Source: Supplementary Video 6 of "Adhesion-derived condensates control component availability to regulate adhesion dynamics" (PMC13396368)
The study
The authors use cultured U2OS human osteosarcoma cells to study TNS1, an adaptor linking active integrins to actin. In cells, TNS1 is found in adhesions and in cytoplasmic, membraneless condensates, and they test how the two pools relate.

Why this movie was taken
Cells with doxycycline-inducible GFP-TNS1 were seeded on poly-L-lysine, a coating that offers little integrin ligand, and integrins were then acutely activated with MnCl2. The only marker is GFP-TNS1, shown as a single panel with a false-colour intensity scale (apparently black and purple for low, orange to white for high). Part of one cell is in view. There are 30 frames; the printed clock runs from 00:00 to 00:29, with no units given (probably hours:minutes, so about 1 min per frame, but this is not stated). The exact moment of MnCl2 addition relative to the first frame is not stated. Scale bar 10 µm.

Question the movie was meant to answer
What happens, if anything, to the distribution of GFP-TNS1 between condensates and adhesions after integrin activation, and where in the cell?

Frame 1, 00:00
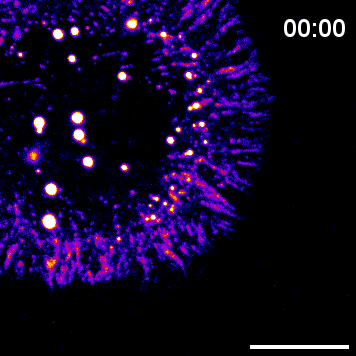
TNS1 links active integrins to actin: its C-terminal region can bind β-integrin tails and its N-terminal region actin. In this U2OS cell, GFP-TNS1 already occupies two pools. One is a set of round, membraneless condensates, up to about 1.5 µm across, whose shape suggests liquid-like material rounded by surface tension. The larger ones lie in the cell interior, and smaller ones cluster along the inner border of the adhesion zone. Two interior pairs, and a few of the small ones beside the adhesions, touch, but a single frame cannot show whether they are fusing. The other pool is dimmer: elongated adhesions arranged radially in a broad peripheral band, as expected if actin pulls inward on integrin-bound sites. Little signal lies between the structures in the interior, so dilute TNS1 appears low on this display, whose top end saturates in the condensates.

Poly-L-lysine holds cells mainly by charge, so few integrins should be engaged. Mn²⁺ shifts integrins toward their high-affinity form without an inside signal, testing whether new TNS1-binding sites draw protein from condensates. The adhesions already present mean this is not an adhesion-free baseline: Mn²⁺ may already be acting, or the cell may be using matrix it secreted or serum protein. If condensates supply adhesions, they should shrink as adhesions gain TNS1.

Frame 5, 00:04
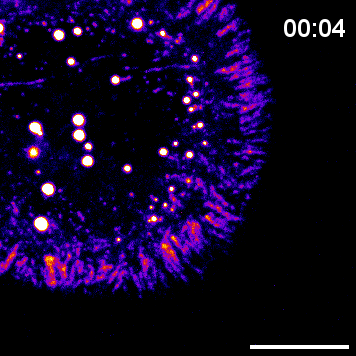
The cell is remodelling its adhesions from the inside outward. Along the flank, TNS1 fades from many inner adhesions while the outermost ones pack into a denser belt. Along the adjoining rim, some adhesions thicken and gain TNS1, most clearly by 00:03–00:04, and the edge advances slightly. Mn²⁺-activated integrins capturing TNS1 at newly spread membrane would explain this, but so would ordinary spreading, with older sites disassembling behind the edge. A thin TNS1 streak sharpening in the interior may be a fibrillar adhesion.

The large interior condensates keep roughly their size, though the saturated display could hide some loss. A few of the small ones bordering the adhesion zone look smaller or dimmer, a hint that nearby droplets yield TNS1 first, though drift out of focus is possible. The two touching pairs have not fused: in each, the small partner separates, and one pair then touches again. Rim adhesions could equally be fed by TNS1 released from inner adhesions.

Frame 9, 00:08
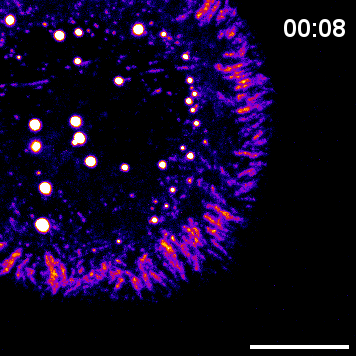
The cell keeps concentrating TNS1 in its outermost adhesions, and the gain is now a net one: signal in the peripheral adhesion zones rises by roughly a quarter to a third over this interval. Along the flank, the belt resolves into thicker, brighter radial adhesions while the zone behind it, already partly emptied, loses only a little more. The adjoining rim creeps outward slightly, and some of its adhesions lengthen in that direction. Mn²⁺-activated integrins creating TNS1-binding sites under actin tension would fit, but so would spreading with turnover of older sites. One interior streak breaks into short pieces while another persists, so not all central adhesions are stable.

Several small condensates beside the adhesion zone continue to shrink or dim, and a few faint ones are nearly lost, strengthening the hint that small droplets near adhesions give up TNS1 first. The largest interior ones hardly change. Focus still matters: one blurred interior droplet brightens and sharpens, probably by moving into the focal plane.

Some droplets may now be fusing: one large droplet loses its attached small partner and ends round, though that partner could have left focus. A small central droplet apparently shifts to a neighbour, which ends with a distinct bud, so contact alone does not guarantee rapid merging.

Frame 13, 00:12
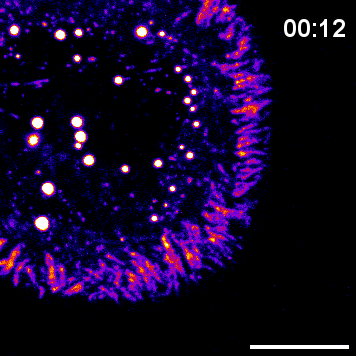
The cell is consolidating its peripheral adhesions into separate, radially aligned plaques. Along the flank, TNS1 concentrates further in a narrow belt while the ground behind it keeps emptying. Along the adjoining rim, a hazy stretch resolves into distinct adhesions, one of them newly bright near the edge. Actin tension on Mn²⁺-activated integrins could drive this bundling and maturation, although ordinary adhesion turnover remains possible. TNS1 signal dips in adhesions and droplets together at 00:10 and recovers by 00:11, too general and brief to be disassembly; a focus shift is likelier.

Loss from the small condensates next to the adhesions becomes patchy. One faint droplet by the flank is lost and another near the rim dims, but most of those along the flank hold their size or regain a little, and the large interior ones stay about the same. Local release of TNS1 could explain the losses, but the movie cannot trace where it goes.

The central droplet's bud remains distinct after several frames of contact, which weakens the earlier suggestion of fusion and points to slow coalescence or simple overlap.

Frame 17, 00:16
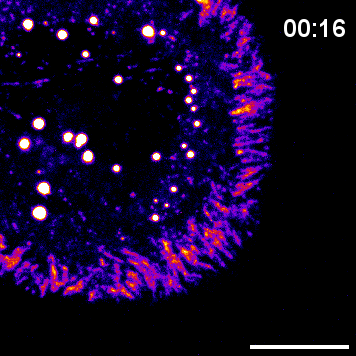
The cell now redistributes TNS1 among its peripheral adhesions more than it adds any overall: the curved junction gains roughly a tenth, the flank and rim only a few percent. In the flank belt, some plaques thicken and brighten at their inner ends, while neighbours thin into separate narrow streaks and one inward-reaching adhesion fades. Along the adjoining rim, adhesions near the edge gain TNS1. Uneven gain and loss suggests each site's recruitment depends on its own integrin engagement and actin tension, though Mn²⁺ effects and ordinary turnover still look alike.

The surviving small condensates bordering the adhesions stop dwindling, and several brighten and enlarge, most clearly at the junction. They are therefore not simply being drained into the adhesions: TNS1 may be recondensing as adhesion uptake slows, or these droplets may be moving into better focus. The large ones show no clear loss.

The central bud detaches by 00:13, so its earlier contact was not fusion. It passes between two large droplets, rejoins one by 00:15, and forms a pear-shaped body by 00:16. This could be the start of coalescence, but display saturation can make touching droplets look joined; rounding would support fusion.

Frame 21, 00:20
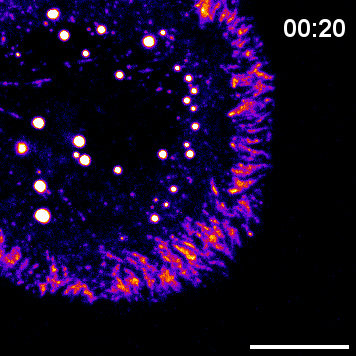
The cell is still loading TNS1 into adhesions at the curved junction, where signal rises by nearly a fifth, while reshuffling it along the flank and rim with little net gain. At the junction, and along the nearby rim, several plaques thicken and brighten, while one farther along the rim shortens and fades. In the flank, some inner ends gain TNS1 as others dim, and the zone behind loses more haze. Actin pulling on integrin-bound sites would explain this uneven growth, with Mn²⁺ probably adding binding sites.

Most small condensates next to the adhesions hold or enlarge slightly, so visible loss from them does not accompany this gain. A mid-sized interior condensate shrinks a little instead. Dilute TNS1, fading adhesions or the saturated droplets could also supply the plaques unseen.

The pear-shaped body did not round up: its small lobe separates by 00:17 and then sits against the lower droplet, so the suggested coalescence was wrong. A neighbouring large droplet vanishes in the same minute; fusion is possible, but lingering haze and the lack of any enlargement in the survivor make movement out of focus likelier. Another interior droplet abruptly blurs and dims, also more like defocus than dissolution.

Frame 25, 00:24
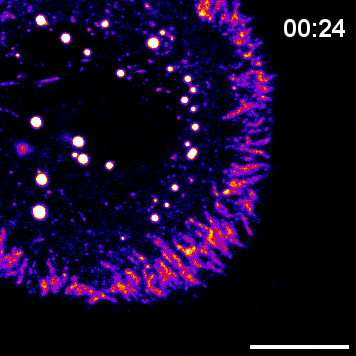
The cell keeps sorting TNS1 into discrete, tension-aligned plaques. At the curved junction, adhesions draw out into longer, parallel radial stripes. Along the rim, several inner adhesions fade while TNS1 stays at the edge, as the flank did earlier. In the flank, one plaque stretches inward and slims while a neighbour's inner end dims. The edge barely advances, so actin-driven remodelling and turnover seem to outweigh spreading here. An interior streak persists but is not static: its end nearer the flank extends by about 1 µm while its inner part fades, so a fibrillar-type adhesion here would be remodelling along its axis.

A condensate near the flank travels almost 3 µm, mostly after 00:22, and meets a similar-sized neighbour. By 00:24 only one elongated body remains in their place. This is the best fusion candidate so far, but earlier contacts came apart, so rounding is still needed as proof. The lobe against the central droplet remains unmerged.

Most small condensates by the adhesions hold or enlarge again; one along the flank shrinks, which could be TNS1 loss or focus. The blurred interior droplet fades further inside a wide halo, supporting defocus.

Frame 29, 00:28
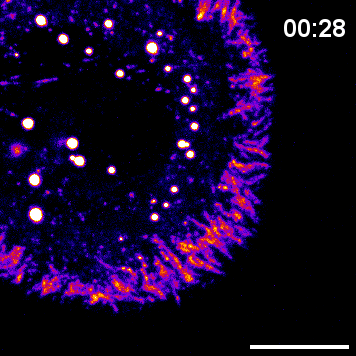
The cell keeps reinforcing its outer adhesions while pruning inner ends. Along the flank, TNS1 gathers into one thicker, brighter cluster and loads the inner end of another plaque, while nearby inward-reaching adhesions dim or shorten. Along the rim, adhesions thicken and two thin TNS1 spikes point outward, possibly nascent adhesions at small protrusions. Integrin engagement under actin tension would explain this, though without an untreated cell Mn²⁺ effects and normal turnover stay inseparable.

The elongated body near the flank was not a fusion, correcting the earlier note: it resolves into two droplets by 00:27, and by 00:28 one carries a bud, probably the small droplet that lay beside them. The central lobe also stays distinct. Repeated contact without merging suggests viscous or surface-stabilised droplets, or overlap at different heights.

Most small condensates near the adhesions hold or enlarge slightly, one along the flank shrinks further, and the large ones persist. Adhesions and neighbouring droplets therefore gain signal together, which does not look like droplets feeding adhesions at this stage; a slow focus change could lift both.

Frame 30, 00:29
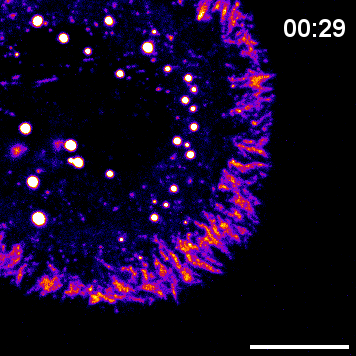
The cell ends the movie with both TNS1 pools still present, and this last step is mostly droplet movement and fine adhesion turnover. The budded condensate near the flank comes apart into a large and a small round droplet, confirming that the bud was a separate neighbour. The central lobe still has not merged with its partner. Large interior condensates shift by about half a micrometre in different directions, so they move independently within the cytoplasm rather than with the stage.

The small condensates near the adhesion zone change no more than they fluctuate between any two frames, and the large ones keep their size, so this step adds no evidence of droplet loss. At the rim, one TNS1 spike fades to a faint dot while the other persists, so only one may be stabilising as an adhesion.

Overall, TNS1 becomes concentrated in peripheral adhesions while small nearby condensates dwindle or vanish early; most survivors later enlarge again. The early phase is consistent with local transfer after integrin activation, the later one much less so, and the movie shows neither TNS1's route nor Mn²⁺ dependence.

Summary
TNS1 links active integrins to actin, and in this cell it is held in two pools: round condensates and adhesions. At 00:00 the adhesions are mostly dim and spread across a broad peripheral band, with small condensates among its inner parts and larger ones in the interior. By 00:08 TNS1 has left many inner adhesions and concentrated in a narrower belt of brighter, radial plaques, as expected if integrin-bound sites mature under actin tension. On the flank, the inner border shifts outward by about 2–3 µm while the cell edge moves about 1 µm; the adjoining rim and junction spread by about 2–2.5 µm over the movie. Signal outside the droplets rises by about a third across the field: the flank gains until about 00:14 and then levels off, while the junction keeps gaining to the end. Several small condensates near the adhesions dwindle or disappear, mainly by 00:08–00:12, but most survivors then enlarge, several by about a quarter to nearly double in cross-section between 00:08 and 00:29. Large interior condensates persist with little change, while a few mid-sized ones slowly shrink. No contact between condensates ends in demonstrable fusion.

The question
Partly. TNS1 becomes concentrated in peripheral adhesions, and early on small droplets beside the adhesion zone are lost, most clearly at the curved junction. Comparing 00:00 with 00:08 shows this best: adhesions gain as nearby droplets and inner adhesions fade, which a uniform brightness change could not produce. From 00:12 to 00:29 the link breaks down, because bordering droplets enlarge while adhesions still gain or hold. A few mid-sized interior droplets lose roughly a fifth to a third of their visible area, but slow focus or height changes could explain both late trends, and saturation hides the content of the largest. The early phase is consistent with local transfer from condensates to adhesions; disassembling inner adhesions or the dilute pool could also supply the plaques. For the related protein tensin 3, talin binding holds it in adhesions and disrupting that binding favours condensates (PMC12637021), so exchange of this kind is plausible. An untreated cell in another of the study's movies shows no comparable adhesion gain over a similar number of frames and mostly stable droplets, but it was made for a different experiment and is not a matched control. With the MnCl2 timing unstated, the movie cannot show that integrin activation is the cause.

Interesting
First, the surviving small condensates bordering the adhesions stay almost in place from 00:08 to 00:29, mostly within about half a micrometre (one drifts about 2 µm), while several interior ones travel 1–2 µm or more. They may be tethered to, or caged by, cortical actin. The difference is fairly clear; its cause is a guess. Tracking droplets with labelled actin, before and after latrunculin, would test it.

Second, condensates touch repeatedly without merging (central bud in contact 00:07–00:12 and free by 00:13; elongated body at 00:24, separate droplets at 00:29). Yet in another of the study's movies two GFP-TNS1 droplets merge and round up within about three minutes, so these droplets can fuse. Here they may be more viscous or surface-stabilised, or only overlap in projection. I am confident that these contacts come apart, but not why. Fast z-stacks and half-droplet FRAP would distinguish these.

Third, a thin interior streak keeps TNS1 to 00:29 while many inner adhesions lose it, but it is remodelled: its end nearer the flank extends by more than 1 µm, mostly after 00:20, as its inner part fades. It may be a fibrillar adhesion growing at one end, with different integrins from the plaques. I am fairly sure of the shift, less sure of its identity. Staining for α5β1 and fibronectin, plus FRAP, would test this.

